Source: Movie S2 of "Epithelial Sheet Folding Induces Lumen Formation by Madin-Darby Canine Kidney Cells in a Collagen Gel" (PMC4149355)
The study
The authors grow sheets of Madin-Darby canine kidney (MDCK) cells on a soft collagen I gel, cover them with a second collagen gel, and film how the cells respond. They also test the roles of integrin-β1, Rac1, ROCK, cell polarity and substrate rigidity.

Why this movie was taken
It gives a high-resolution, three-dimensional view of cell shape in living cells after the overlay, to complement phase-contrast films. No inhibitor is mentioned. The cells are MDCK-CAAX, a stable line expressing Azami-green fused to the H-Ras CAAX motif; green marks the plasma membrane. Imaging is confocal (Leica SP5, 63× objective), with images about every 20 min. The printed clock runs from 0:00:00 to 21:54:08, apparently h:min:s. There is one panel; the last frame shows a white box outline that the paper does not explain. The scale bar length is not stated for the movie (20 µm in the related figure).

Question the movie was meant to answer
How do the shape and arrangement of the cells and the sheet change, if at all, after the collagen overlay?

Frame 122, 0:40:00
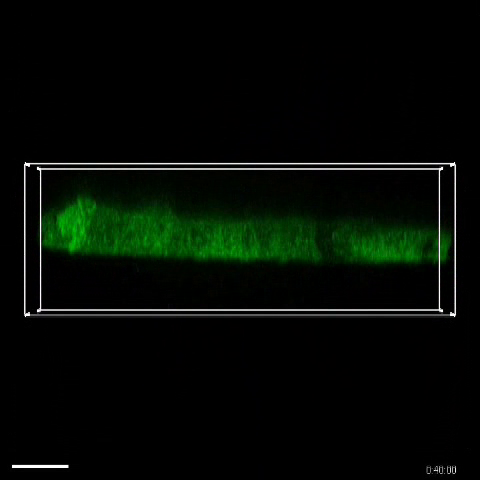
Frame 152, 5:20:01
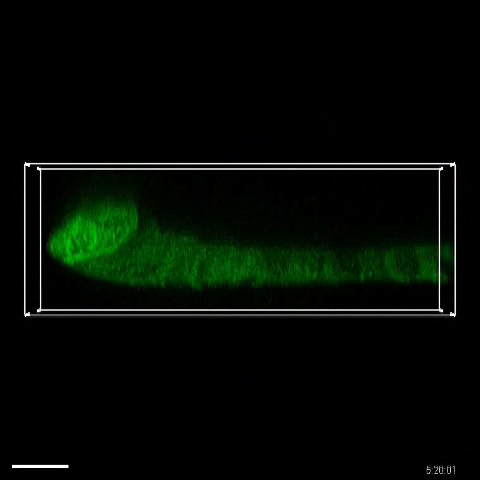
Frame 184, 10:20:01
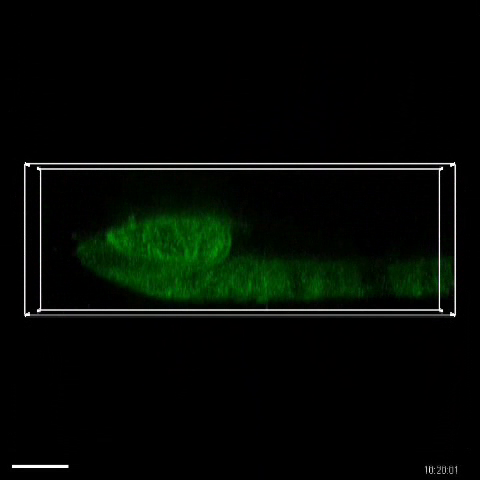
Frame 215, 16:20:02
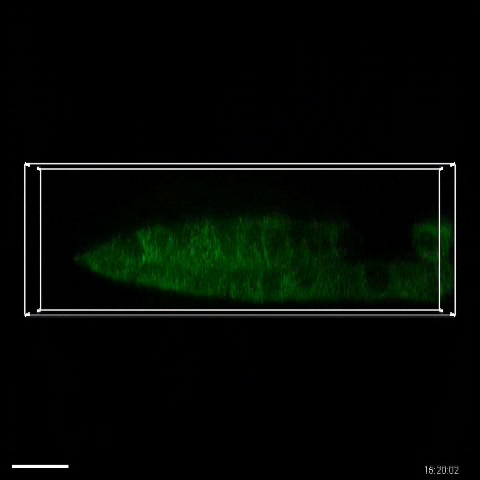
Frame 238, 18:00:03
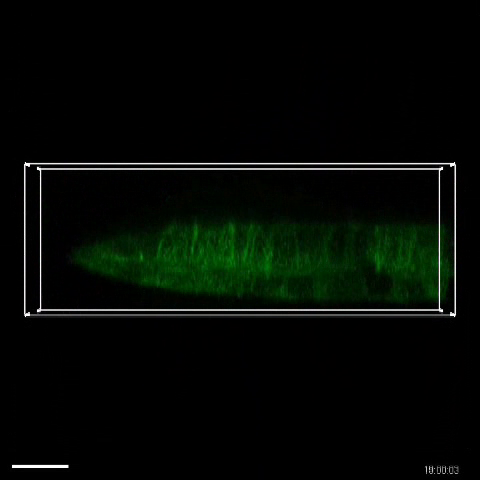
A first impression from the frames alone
A second layer is added without obvious shortening or thinning of the first. Seen: the upper layer grows to cover nearly the whole transect at about the same height as the lower one. The lower layer still spans the view, keeps a similar thickness, and a dark interior region stays at a roughly similar distance from the bend. Inference: if the upper layer were fed only by lower cells passing around the bend, that interior region should approach the bend, and it does not clearly do so. Extra tissue may come from convergence as an inward-folding rim shortens its circumference, from flow along the margin into the strip, from division, or from interior replenishment. This weakens a simple two-dimensional conveyor and asks how the epithelium balances area in three dimensions. The dark region's identity over time is uncertain.

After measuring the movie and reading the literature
Folding cell sheet doubles while keeping its footprint
A kidney-cell sheet covered with collagen folds its rim inward into a second storey while keeping almost the same footprint, a puzzle the source paper already states; in one narrow strip of one colony, the lower storey near the fold also stretches and creeps toward the bend.

The limits come first. This is one strip, one or two cells wide, of one colony. Single cells could not be followed around the bend, sideways inflow could not be measured, and no other movie can repeat the flow measurement.

A collagen-covered MDCK sheet folds its rim inward until a second layer lies on the first. The first reader saw that the lower layer seems neither to shorten nor to thin, and doubted that flow around the bend could supply the new layer.

The length part is right. The dark region is one persistent dim feature, about 301 pixels from the tip at the start and 303-308 at the end. But it lies beyond the tissue that moves. Of ten start points nearer the bend, all ten approach the tip, by 40-57 pixels, and the segment behind them stretches 33-47%, with a tracker that recovers known stretches. Most of this happens after the layer is covered. Upper-layer texture moves away from the bend on average at all nine positions tested. Opposite flows in the two layers fit a conveyor around the bend; they do not prove it.

Other results limit this. The deeper segment shortens by 23%, so the lower layer does not stretch throughout. Thinning appears at 13 of 13 positions with two interface criteria, but the ratio is 0.59 or 0.76, and 0.88 if total height is simply halved. I therefore treat thinning as likely but not sized. The uncovered interior of a whole colony expands only about 9%.

Two facts reduce the puzzle. A second front enters from the right and builds the last part of the upper layer. Strip cross-section grows 25-66% depending on threshold, perhaps 7-42% without that tissue, rather than doubling. Sideways inflow, growth or blur may supply the rest.

The footprint shrinks only 9-14% in two of two measurable colonies. The paper already says that the area is maintained while the surface doubles, finds few divisions, sees folding with a division inhibitor, and credits top-layer flattening. It also shows distant cells rarely moving. In this strip the top layer is not the thinner one, and the paper's own later sections look similar by eye, so flattening may not be the whole answer. That is a modest addition to a published point, not a new phenomenon.

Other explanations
1. Top-layer flattening alone (the paper's explanation). For: Fig S6C,D, 20 cells from two experiments. Against in this strip: upper layer 41-49 px, lower 27-38 px, and by eye the layers look similar in the finished L (Fig S2B) and in the DMSO section at 15 h (Fig S10C). Upward blur may inflate the top layer. Sole cause here: 0.15.
2. Convergence of the closing rim or lateral flow into the strip. For: the rim closes to a point with radial creases in S1; positive residual area. Against: untestable in this strip. Likely contributor (0.6), sole cause 0.15.
3. Division or growth. For: some mitoses in Fig S6A. Against: few labelled cells and folding in roscovitine, though that panel stops at 10 h with the hole still open. Sole cause 0.07.
4. Display artefact: narrow view, perspective, intensity drop about 25 to 21, threshold-dependent area. It could account for some of the thinning; it does not easily give opposite flows in the two layers. 0.1.

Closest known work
PMC4149355 (opened, source) is nearest: same constant footprint, doubled surface and stationary interior, explained by top-layer flattening. Left as new: the measured stretch and flow of the lower layer near the bend, in 1 strip. PMC9256595 (opened at selected passages): model of a proliferating sheet buckling between walls, not rim migration. PMC4231087 (opened only as a word search: overlay, fold, flatten, thickness; no match). PMC4831833 (abstract opening only): MDCK edge speeds in confined flat shapes. Searches in checks gave no second paper on this fold.

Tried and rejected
Frames after 239 as extra data: a replay. The dark gap alone as a flow marker: it lies beyond the moving part. A firm 20-40% thinning, as in my first draft: narrowed, because the ratio runs from 0.59 to 0.88 with the criterion and is unstable soon after coverage. Stretch of the whole lower layer: rejected, 310-420 shortens 23%. Broad expansion of the uncovered interior in S1: only about 9%. Outlines of S3 and S5: segmentation failed.

